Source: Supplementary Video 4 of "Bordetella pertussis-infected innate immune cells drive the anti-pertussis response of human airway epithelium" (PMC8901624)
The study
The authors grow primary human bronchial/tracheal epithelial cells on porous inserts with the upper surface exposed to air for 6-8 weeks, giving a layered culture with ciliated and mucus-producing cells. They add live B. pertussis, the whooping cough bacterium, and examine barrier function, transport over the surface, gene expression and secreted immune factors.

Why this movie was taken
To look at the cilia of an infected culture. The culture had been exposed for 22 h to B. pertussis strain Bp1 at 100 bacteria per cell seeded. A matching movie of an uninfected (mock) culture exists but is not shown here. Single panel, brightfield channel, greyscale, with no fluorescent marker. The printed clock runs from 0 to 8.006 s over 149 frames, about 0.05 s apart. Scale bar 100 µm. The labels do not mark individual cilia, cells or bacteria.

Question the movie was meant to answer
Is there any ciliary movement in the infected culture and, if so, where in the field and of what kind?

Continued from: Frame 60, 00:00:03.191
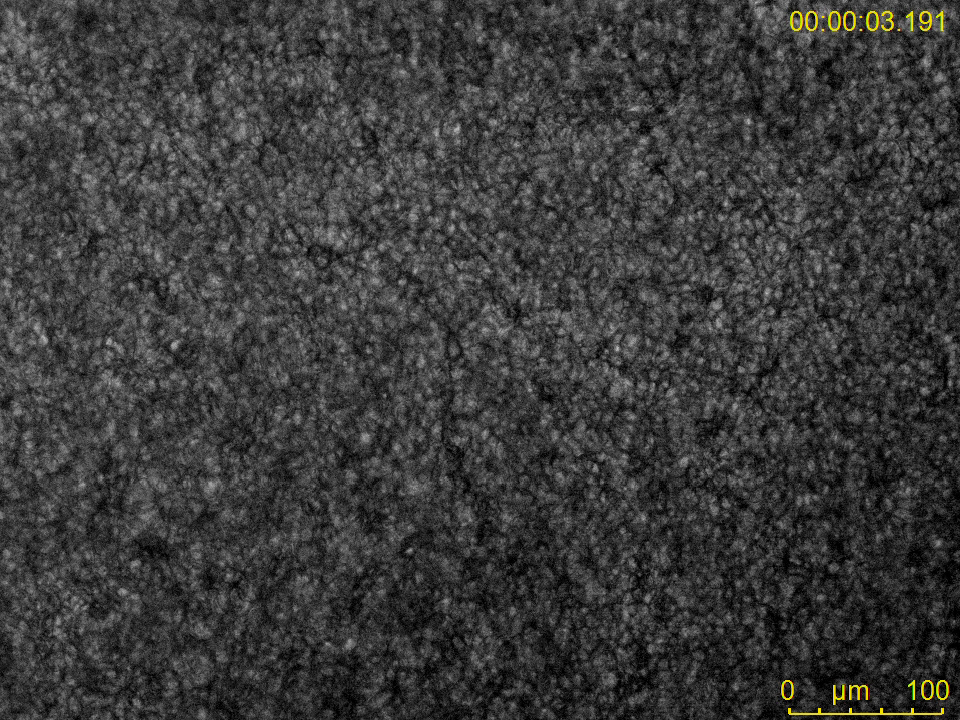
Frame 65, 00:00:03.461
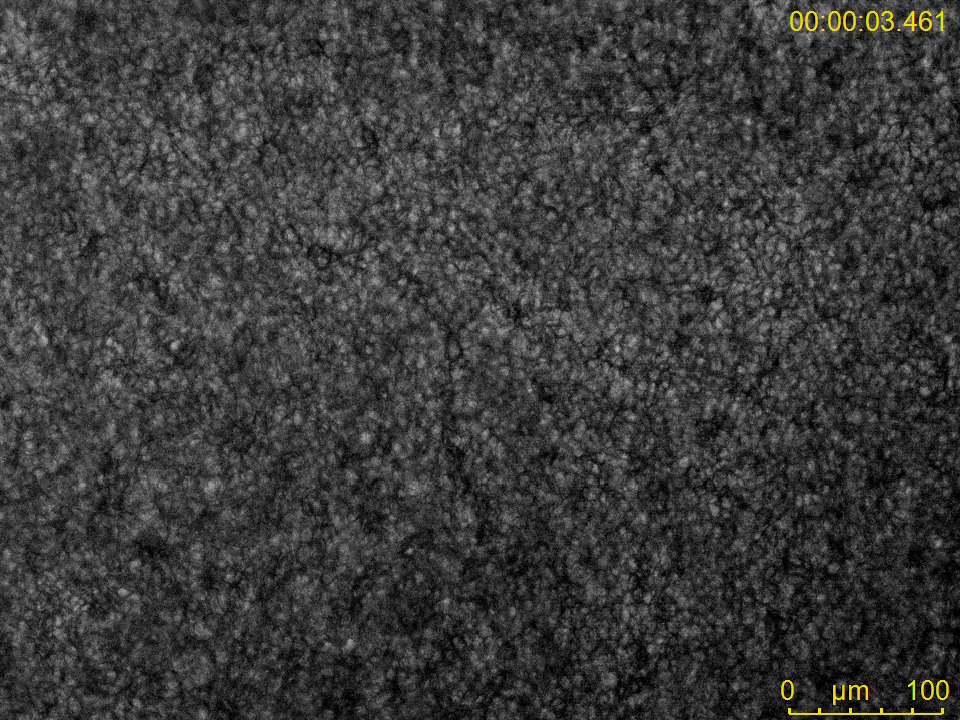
The epithelium did not visibly change over these 0.27 s, nearly three strokes of a healthy cilium. Cell tops and dark seams keep their arrangement, and the region of greatest variation is again stationary cells under faint grain, with no cluster flickering as a unit. Coordinated dynein-driven beating therefore remains undetected across the field.

The two candidate sites gain no weight. The gap beside the short streak, and the dark border and bright bar at the field's edge, differ between pictures only as much as the grain over any other cells. Cilia anchored to one or two cells should make contrast at such places change more than their surroundings, and repeatedly. Beating too weak to rise above the grain is still possible, and nothing is seen being carried.

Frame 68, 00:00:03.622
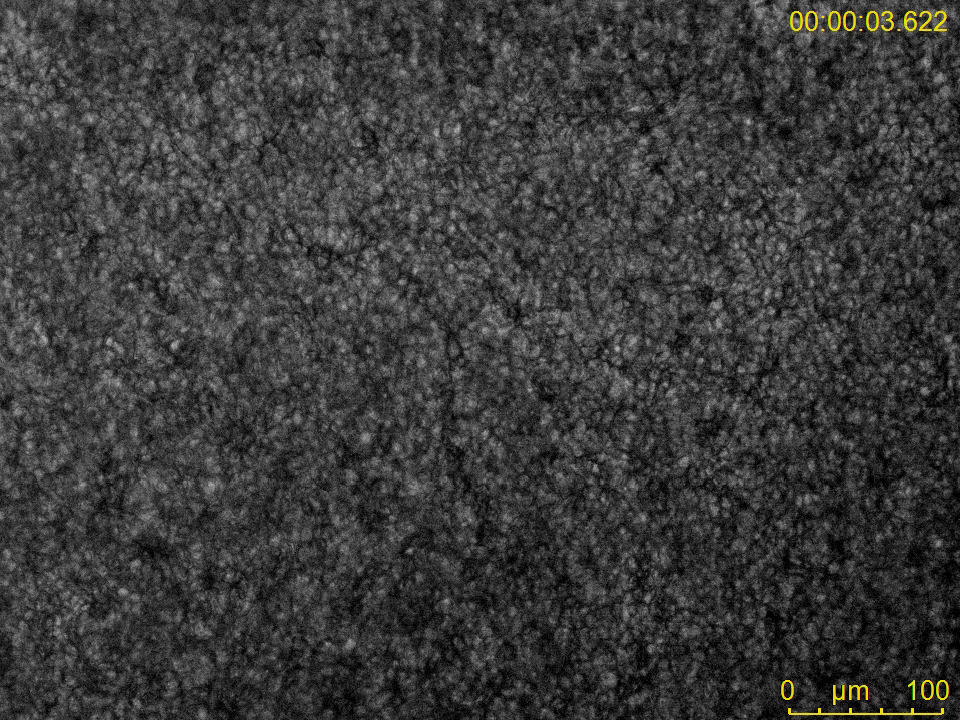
The epithelium did not visibly change over these 0.16 s, about one and a half strokes of a healthy cilium. Rounded cell tops and dark seams keep their places, and even where variation is greatest no cell or cluster alternates in brightness, so coordinated dynein-driven beating remains undetected across the sheet.

The short streak beside the dark gap stays anchored and shows no back-and-forth change. Bright points bordering dark patches in the dimmer part of the sheet also hold their places, with differences no larger than the grain, as expected of fixed refractile edges and not of cilia twitching on one or two cells.

Stopped cilia still fit the quiet cells, but lost, sparse or out-of-focus cilia do too.

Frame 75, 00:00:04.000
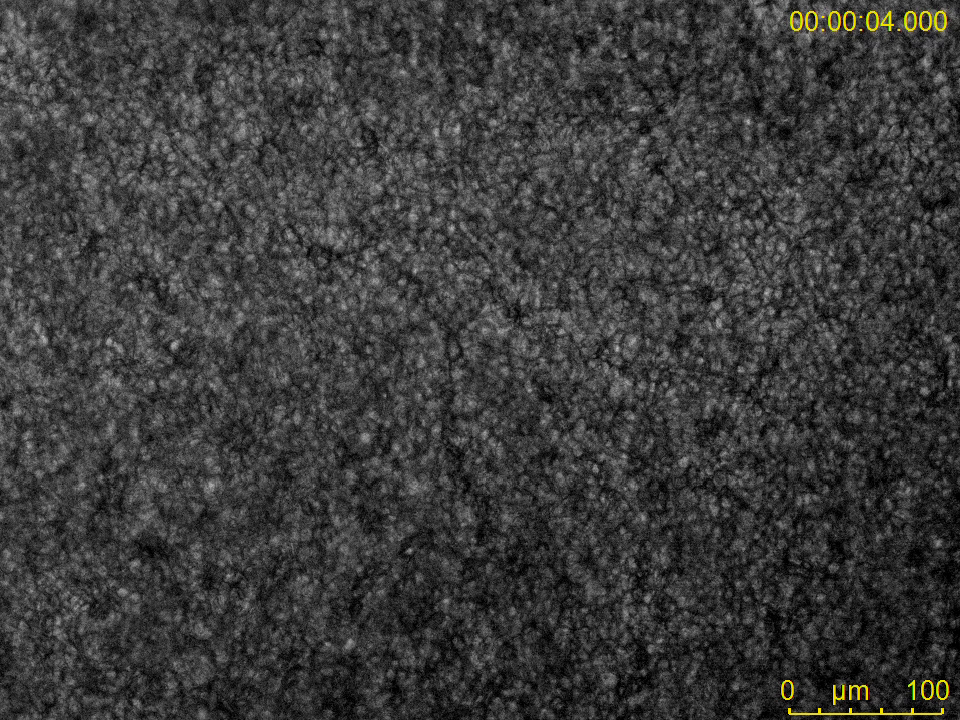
The epithelium did not visibly change over these 0.38 s, nearly four strokes of a healthy cilium. The most variable area contains a cluster of outlined cells and two dark patches, all of which stay fixed. No cell or group there brightens and dims repeatedly, as neighbours sharing a beat should. Dark seams keep their contrast and position across the sheet, so neither refocusing nor dynein-driven bending is evident.

At the edge of the field, the narrow light-and-dark feature stays anchored, and its dark border varies only as the grain does. It gives no sign of twitching cilia.

The quiet has now lasted about 4 s, long enough to make a brief shared pause in beating unlikely. Stopped cilia would fit, as would lost, sparse or out-of-focus ones.

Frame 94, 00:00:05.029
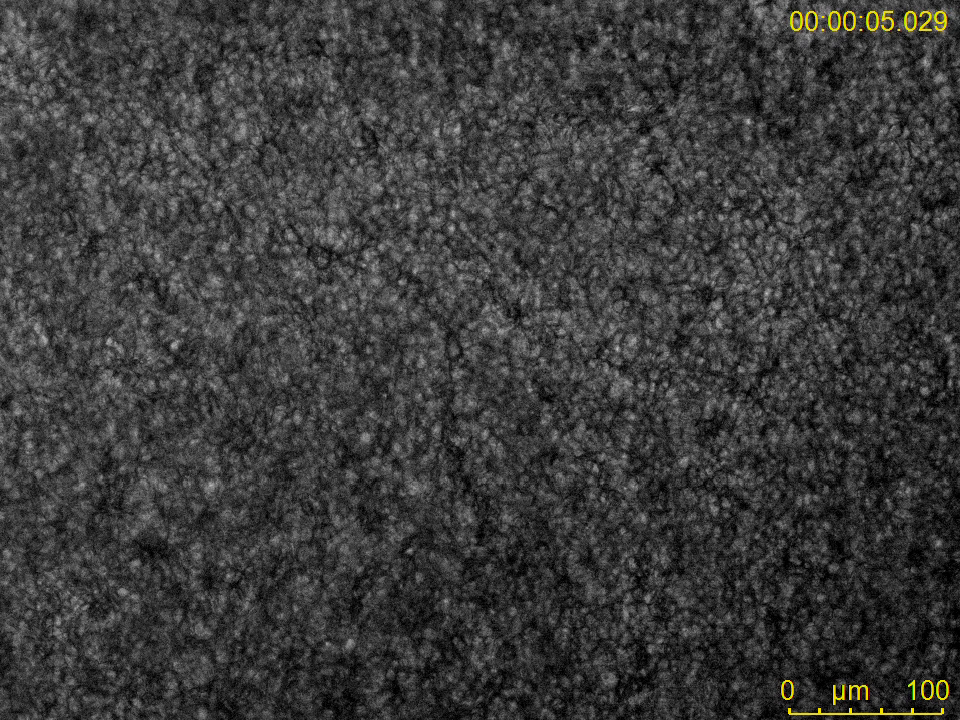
The epithelium did not visibly change over this 1.03 s, enough for about ten strokes of a healthy cilium or two to three at a much slowed rate. A branching dark seam, the small outlined cell along it and the bright cell tops on either side all keep their shape and place. Slight differences in crispness run across the whole area rather than recurring over particular cells, so they read as focus or image noise, not dynein-driven bending. The streak beside the dark gap is still there, with no readable rhythm.

In other airway cultures, densely beating cilia make the surface shimmer even somewhat out of focus, because they deflect the light and tug on the fluid and mucus above them. The lack of any such shimmer makes poor focus alone a weaker explanation for the quiet. Stopped cilia fit, as do sparse or lost ones; without the mock culture, this movie cannot tell which.

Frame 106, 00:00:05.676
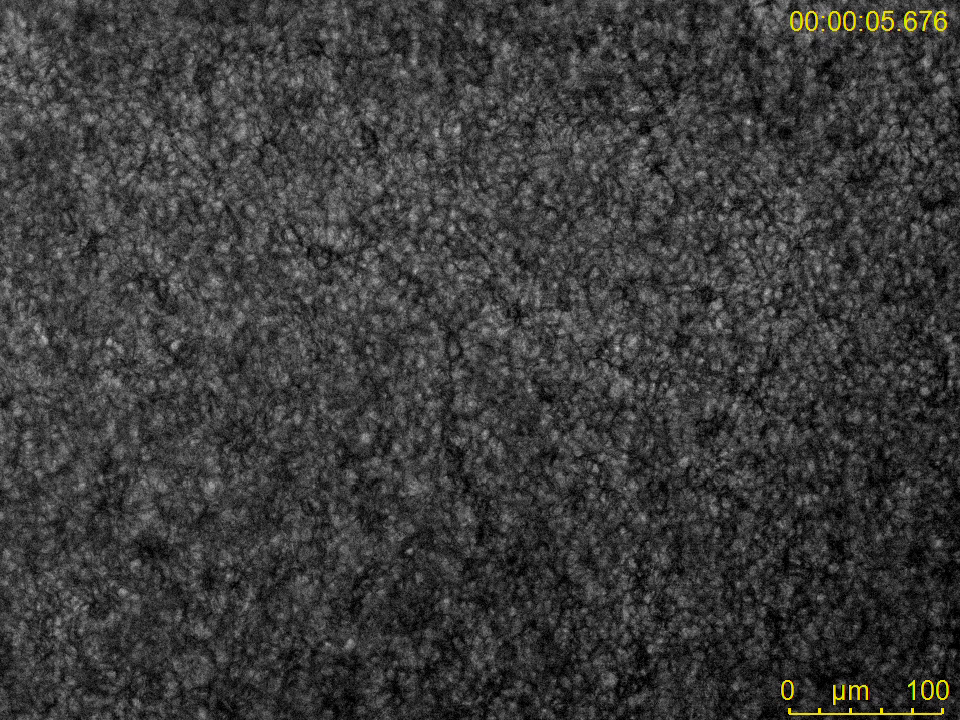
The epithelium did not visibly change over these 0.65 s, about six strokes of a healthy cilium. Rounded cell tops and the dark patches among them stay fixed, and no cluster brightens and dims as a unit. This argues mainly against slow or irregular beating. A steady rhythm near 9 per second could look almost frozen when compared about every 0.1 s, although independently beating cells would rarely all keep exactly that rate.

The streak beside the dark gap is still in place. It looks more or less broken in single pictures because the grain over it changes, but its average brightness does not shift more than that of other cells, and no return stroke is readable. It therefore offers no evidence of cilia still bending, and nothing is seen being carried over the surface. Whether the quiet cells hold stopped cilia, or few cilia at all, is still unresolved.

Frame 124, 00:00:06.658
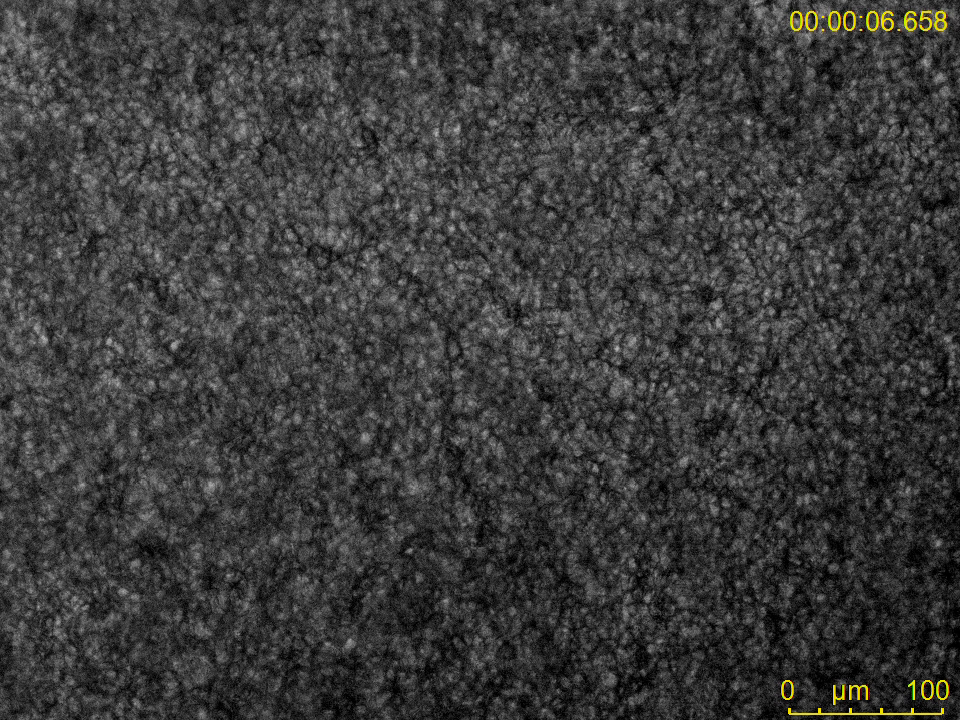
The epithelium did not visibly change over this 0.98 s, time for about ten strokes of a healthy cilium. The long dark seam, the small outlined cell on it and the bright cell tops nearby keep their places, and the seams keep their contrast, so the sheet has neither moved nor drifted out of focus. No cluster alternates in brightness at steps of about 0.16 s, where a steady 9-per-second beat should reverse each time. This makes the hidden rhythm I raised last time less likely, although fast strokes blurred by a long exposure could still escape notice.

The streak beside the dark gap is in the same place, with differences no larger than the grain, as a fixed refractile edge would show. Surviving dynein-driven movement is unproven there and undetected elsewhere; stopped, sparse or lost cilia all still fit.

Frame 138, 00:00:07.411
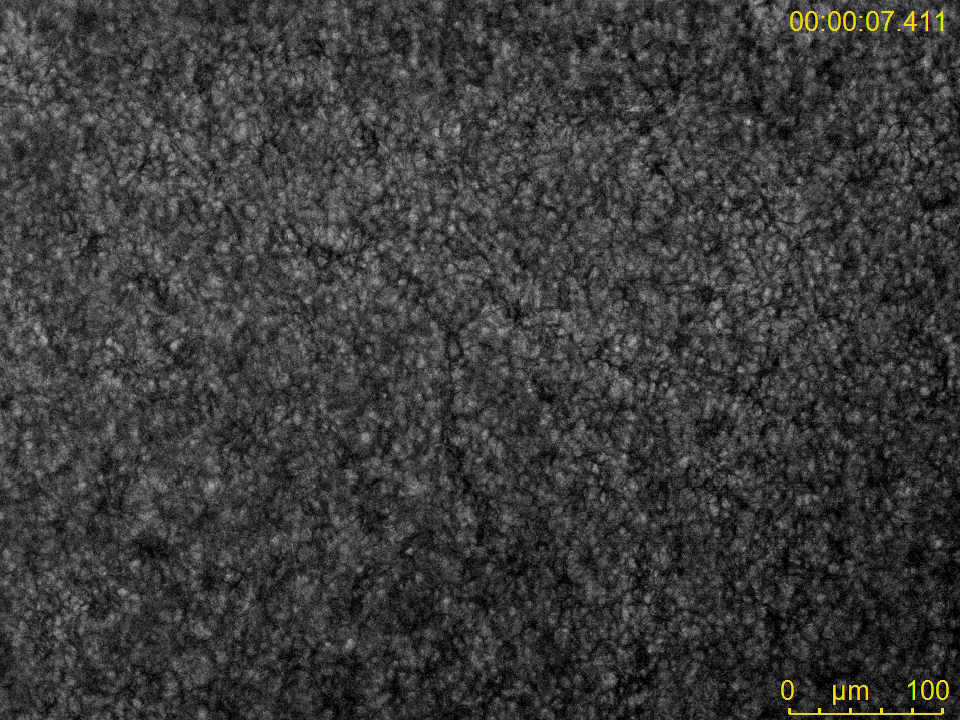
The epithelium did not visibly change over these 0.75 s, about seven strokes of a healthy cilium. The small outlined cell on the long dark seam and the bright cell tops around it stay put, and no cluster flickers as a unit. The outlines keep the same contrast from start to end, with only the fine grain over them changing.

The streak beside the dark gap also stays put. Single pictures show it more or less broken, but by no more than the grain alters other bright cells, and no stroke direction or rhythm is readable. A fixed edge explains it at least as well as cilia bending on one or two cells. If any dynein-driven movement survives, it is too weak or too sparse to see, and whether the quiet cells' cilia are stopped, sparse or lost remains open.

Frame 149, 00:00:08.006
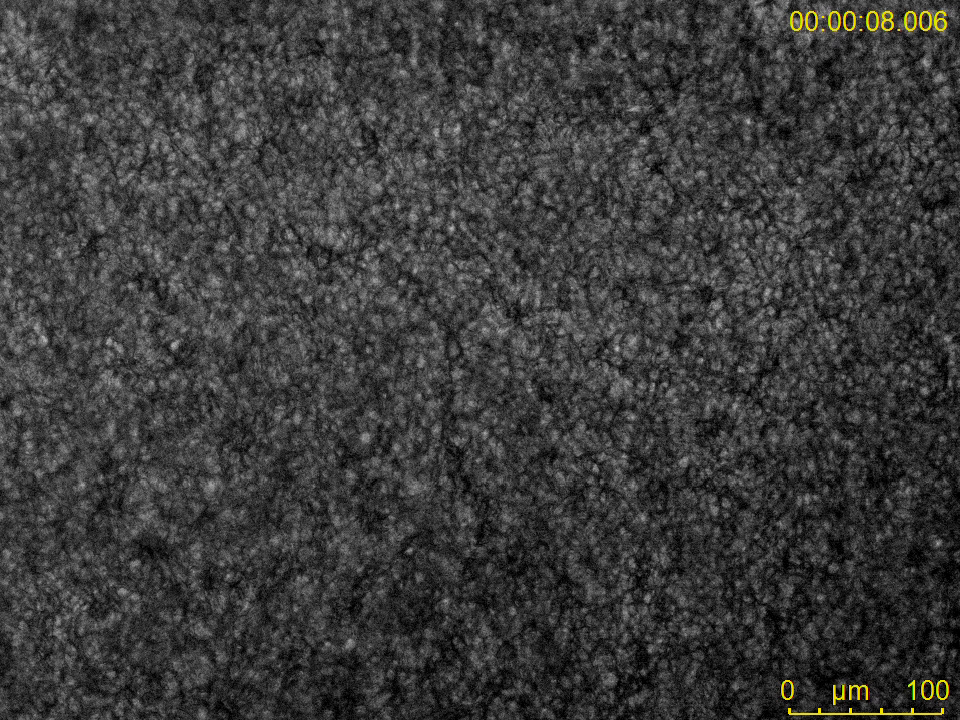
The epithelium did not visibly change over these last 0.6 s, about six strokes of a healthy cilium. Cell tops and dark patches keep their arrangement, and no cluster flickers as a unit. The streak beside the dark gap is still in place, and its contrast has not changed beyond the grain, so it reads as a fixed refractile edge.

Over 8 s, then, dynein-driven beating is undetected across nearly all of the sheet. One bright, elongated cell profile beside a dark seam carries a very faint steady rhythm, about 8.3 per second and only about 1% of its brightness. This may be a single cell with working cilia, but it is close to the limit of detection and could be chance. Isolated movement of that kind probably could not clear mucus.

The cell layer still looks continuous, so this quiet does not require large-scale shedding. In the study's uninfected culture, filmed at the same rate, many cells flicker about 5-8 times per second. Loss of beating through infection would fit that contrast, but this field was not filmed before infection, so whether its cilia stopped, disappeared or were always sparse is unknown.

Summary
A healthy airway epithelium clears mucus when dynein motors bend the hundreds of cilia on each ciliated cell about 10 times per second and neighbouring cells coordinate their strokes. In this culture, 22 h after *B. pertussis* was added, that activity was not detected across nearly all of the sheet. From 0 to 8.006 s, time for about 80 healthy strokes, cell tops and dark seams kept their arrangement and contrast, no cluster flickered as a unit, and nothing was visibly carried over the surface. Short gaps (2.490-2.759 s) showed no half-stroke reversal, and longer ones (such as 2.759-3.191 s) showed no broad, slow strokes. What changes between frames is grain, not movement or refocusing.

The uninfected culture, filmed at the same rate, behaves differently: many cells flicker about 5-8 times per second, and broad shadows shift slowly over parts of its surface. Sampling rate alone therefore cannot explain the quiet here. The sheet stayed continuous at this scale.

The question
The movie answers this for widespread beating: none is detected. The frames at 0.000, 2.329, 4.000 and 8.006 s share one cell pattern, and the short steps from 2.437 to 2.759 s show no local beating rhythm. A cell-sized flicker of about 3% of the brightness would almost always have been found; weaker beating could be missed. The bright streak beside a dark gap and the feature at the field's edge vary no more than their surroundings and are probably fixed edges. The only possible movement is one bright cell profile beside a dark seam, with a faint rhythm near 8.3 per second and about 1% of its brightness over the whole 8 s. If real, it is one isolated cell beating in place, without a readable direction. The contrast with the uninfected culture fits an effect of infection, but one field of each cannot prove it, and stopped, lost or sparse cilia would look alike.

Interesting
1. One cell may still beat in an otherwise quiet sheet. It may have escaped ciliostasis, perhaps through fewer attached bacteria. Confidence is low, since the rhythm is barely above chance. Imaging at 200 frames per second or more at higher magnification, with spectral analysis against nearby cells, then staining cilia and bacteria at that site, would test it.

2. The sheet looks continuous although beating is undetected. Cilia may fail before cells detach in large numbers. In a human airway model, tracheal cytotoxin with endotoxin left the average beat rate unchanged at 24 h, yet fewer cilia beat and cells were extruded (PMC7873972), so stopping and loss can overlap. Confidence is moderate for continuity at this scale and low for that sequence, since cells could have been shed and replaced earlier. Following one field from before infection, then staining acetylated tubulin and tight junctions, would separate stopped from lost cilia.

3. Surface transport appears to have failed along with beating. No particles visibly drift here, and in the study's bead movies, beads on an infected culture stay in place while those on an uninfected one travel across the field. Confidence is moderate that transport is lost, and low for why: cilia may have stopped, or thickened mucus may hold material in place. Repeating the bead tracking before and after a gentle wash, in mock and infected cultures, would separate these.

